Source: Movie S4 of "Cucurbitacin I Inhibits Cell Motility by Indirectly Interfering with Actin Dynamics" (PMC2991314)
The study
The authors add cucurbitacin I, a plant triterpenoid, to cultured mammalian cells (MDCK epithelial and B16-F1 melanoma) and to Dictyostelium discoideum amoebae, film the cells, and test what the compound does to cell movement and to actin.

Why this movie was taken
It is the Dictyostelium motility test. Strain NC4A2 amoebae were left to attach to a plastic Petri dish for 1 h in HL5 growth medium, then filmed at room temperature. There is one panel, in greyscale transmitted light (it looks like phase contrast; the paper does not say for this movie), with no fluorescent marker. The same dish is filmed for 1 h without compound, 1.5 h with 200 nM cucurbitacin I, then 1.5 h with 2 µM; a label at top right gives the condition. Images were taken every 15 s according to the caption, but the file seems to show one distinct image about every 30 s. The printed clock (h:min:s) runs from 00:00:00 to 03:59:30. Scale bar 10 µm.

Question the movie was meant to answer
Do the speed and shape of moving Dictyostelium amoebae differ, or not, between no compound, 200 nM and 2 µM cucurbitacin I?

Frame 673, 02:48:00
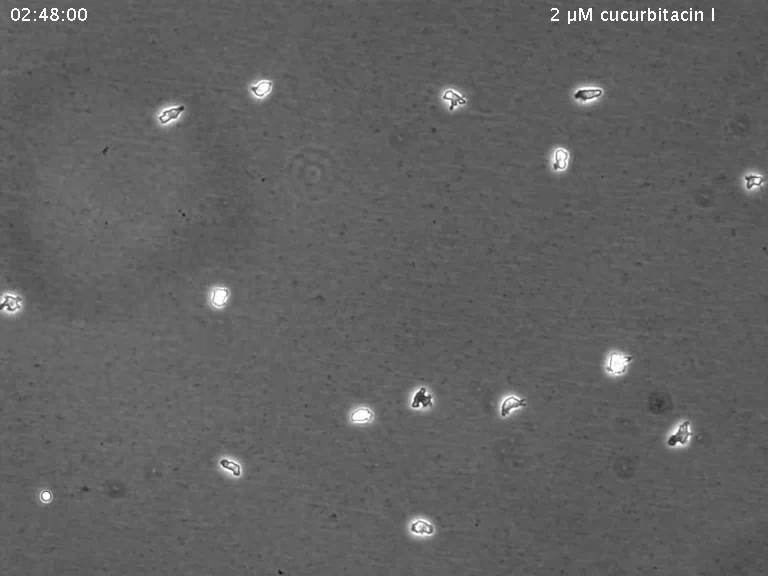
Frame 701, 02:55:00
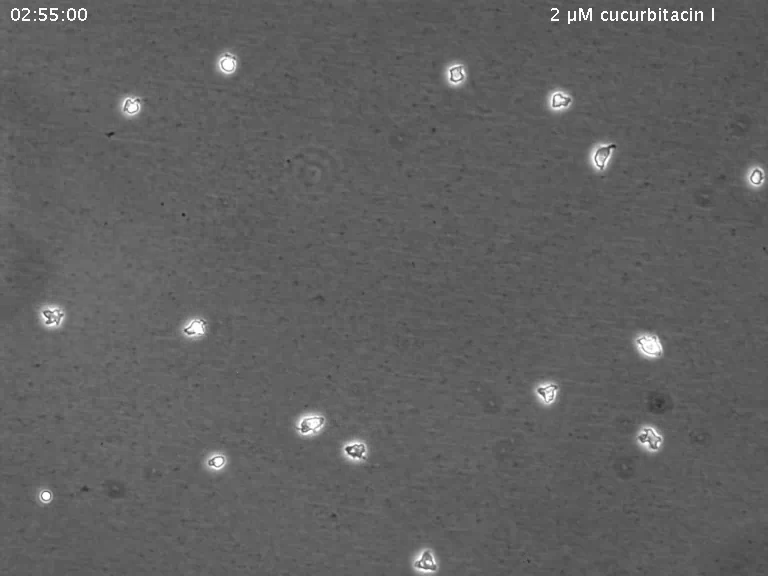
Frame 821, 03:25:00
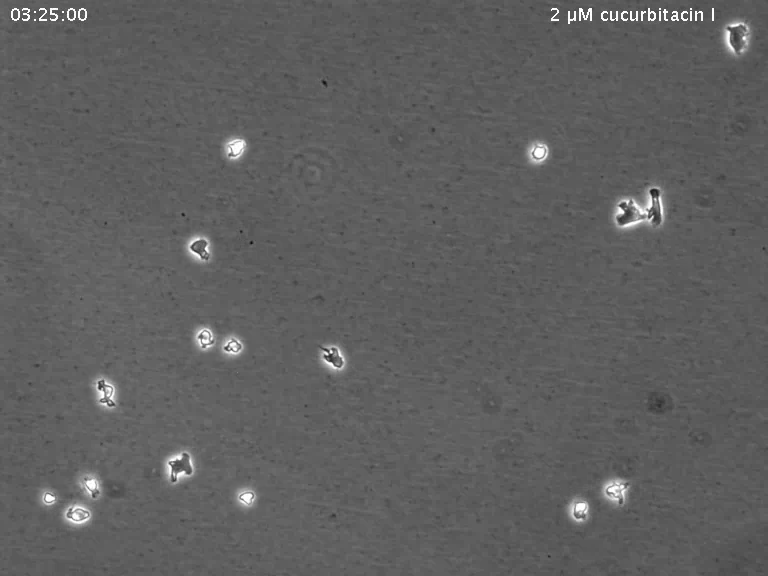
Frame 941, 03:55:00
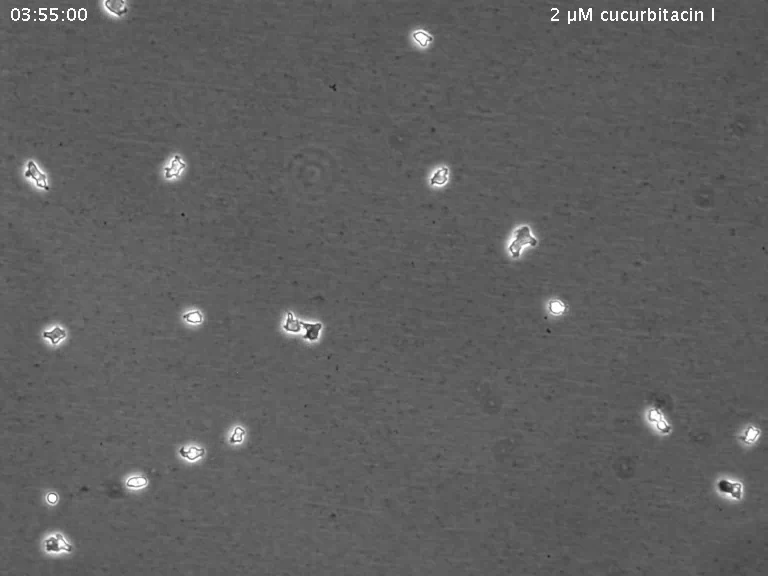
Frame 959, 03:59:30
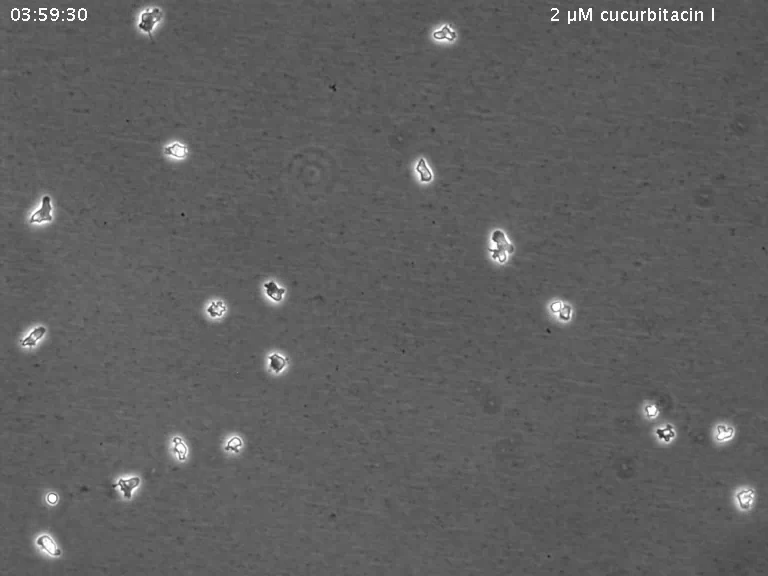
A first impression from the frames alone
A cell forms three smooth round lobes, becomes one sphere again, then cleaves in two. Seen: the cell is flat, dark and elongated at 03:46. At 03:52:30 it is a trefoil with three smooth round lobes, unlike the ragged pseudopods elsewhere. At 03:55 it is a single round body, and by 03:59:30 it is two abutting lobes. Inference: the trefoil may be large blebs from a strongly contracting cortex at mitotic entry, or an abandoned three-way partition in a multinucleate cell. The other divisions are described as rounding, elongation and a single waist, so the trefoil stage stands out.

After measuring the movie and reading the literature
Dividing amoeba draws in lobes before rounding
One crawling Dictyostelium cell stopped, its flat part pinched into two smooth round lobes beside a bright body for about two minutes, both lobes were drawn back in, and the cell then rounded up and began an ordinary two-way division.

Three limits come first. There is no nuclear, actin or myosin marker, so stage and force are not measured. All 3 divisions found occur under 2 µM compound, with none to compare without drug. The true trefoil is seen in 1 of these 3 divisions.

The sequence itself is real. A single isolated amoeba can be followed at every 30 s image. Until about 03:47 it crawls as a flat, dark, ragged cell. By 03:49:30 it is a bright lobe beside one flat dark sheet. Between 03:50:30 and 03:51:30 the sheet acquires a waist and becomes two smooth grey lobes. The trefoil is nearly still for about two minutes, with shape change at the 5th-8th percentile of 6285 single-cell steps. One lobe then merges with the bright body, the other shrinks away, and by 03:55 the cell is one compact body. A single waist follows; the daughters still abut when the file ends.

The lobes do not look like blebs emerging from a round cell. They are carved from an existing sheet and afterwards only shrink. Nor does the cell look multinucleate: rounded and cleaving, it has the projected area of the other two cells that divide in two.

Those two divisions are the best comparison. One cell carries a smooth grey lobe for several minutes, draws it in, elongates and divides; the other absorbs a grey side lobe, rounds and divides. When four-image windows from all cells are ranked against the trefoil, these two cells come 1st and 3rd among the others, of 6251 windows. The margin is small, and the reverse comparison is weak: their own templates place the trefoil only at the 88th and 98th percentiles. A stricter test did not link them and failed its own control. The resemblance therefore rests partly on looking.

I read the event as the ordinary stop of crawling and rounding before division, in which this cell's flat margin rounded off and drained into the body. Dictyostelium is already described as stopping, rounding, elongating and furrowing, with surface area falling from interphase to metaphase. What is left is a tidy intermediate shape in one cell.

Evidence against: drug-free cells also become briefly lobed without dividing, interphase look-alikes score close behind, and long quiet stages are not specific to division. The paper reports no effect of the compound on these amoebae, and neither its text as read nor Figures 5, 6 and S1 show the event.

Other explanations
(a) True blebs pushed out by a contracting cortex, about 8%. For: smooth round outline just before division. Against: lobes are carved from a flat sheet, hold about 2 min, then only shrink. Sampling at 30 s could hide a fast start.
(b) Abandoned three-way partition of a multinucleate cell, about 3%. For: three lobes of roughly similar size. Against: same projected area as 2 of 2 other binary dividers; lobes vanish before the rounded stage and one two-way waist follows; fused multinucleate cells cleave by unilateral furrows. Nuclei were not seen, so not excluded.
(c) Interphase cups or pseudopods that happen to precede division, about 11%. For: loop/cup shapes at 909-917; control cells become two- or three-lobed without dividing (143-165, 119-127); interphase look-alikes reach 0.78 in one image and 0.64 over four; weak reverse matches. Against: by eye these interphase matches change shape from image to image, while the trefoil holds still.
(d) Effect of 2 µM cucurbitacin, about 3%. For: 3 of 3 divisions are under 2 µM. Against: the paper reports no change of shape or actin in Dictyostelium; lobes resolve and furrowing proceeds. Not excluded.
(e) Touching neighbour or editing artefact: excluded.

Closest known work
Nearest: PMC6562445 (opened by passages): Dictyostelium cells entering mitosis cease migration, become round, elongate and furrow. Same order; no lobed stage in the passages read. What is left as new is only the still, smooth two-lobed stage between stopping and rounding, in 1 cell.
PMC7156592 (opened): total surface falls about 7% from interphase to metaphase and membrane uptake is suppressed in early mitosis, linked to rounding. Same stage, but cells flattened under agar.
PMC5735089 (opened): detached cells become spherical at the start of mitosis, then furrow. No lobes in passages read.
PMC4807848 (opened): on rounding, spread cells store excess surface in many bleb-like protrusions; mitosis named as one context. Here there are two large lobes derived from a sheet, in an amoeba.
PMC7349700 (opened): multinucleate Dictyostelium cells cleave by unilateral furrows; differs in cell size and in lobes vanishing before division.
Seen in searches only, not opened: PMC9016623, PMC11099102.

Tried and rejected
First linking script lost ended tracks, corrected in a check. Split detection mostly returned cells that touched and parted; it gave only a late birth for the (215,338) division and missed the other two, which came from a list of stationary rounded cells. The list of three divisions may therefore be incomplete, including in the drug-free hour.
Low shape change as a mitosis signature: rejected, it also picks large, immobile or briefly rounded cells that do not divide.
Dark/bright pixel counts gave no clean lobe-volume curve.
Persistence test with fixed thresholds: only 2 runs, each matching its own template; the (656,421) template did not recover its own event, so this test failed its positive control and its lack of interphase hits is not used.
Threshold-free window ranking: supports the link from trefoil template to the other two divisions (1st and 3rd), does not support it in reverse (88th and 98th percentile).
Drug-related excess of divisions (0 in 2.5 h, 3 in 1.5 h): too few, one dish.

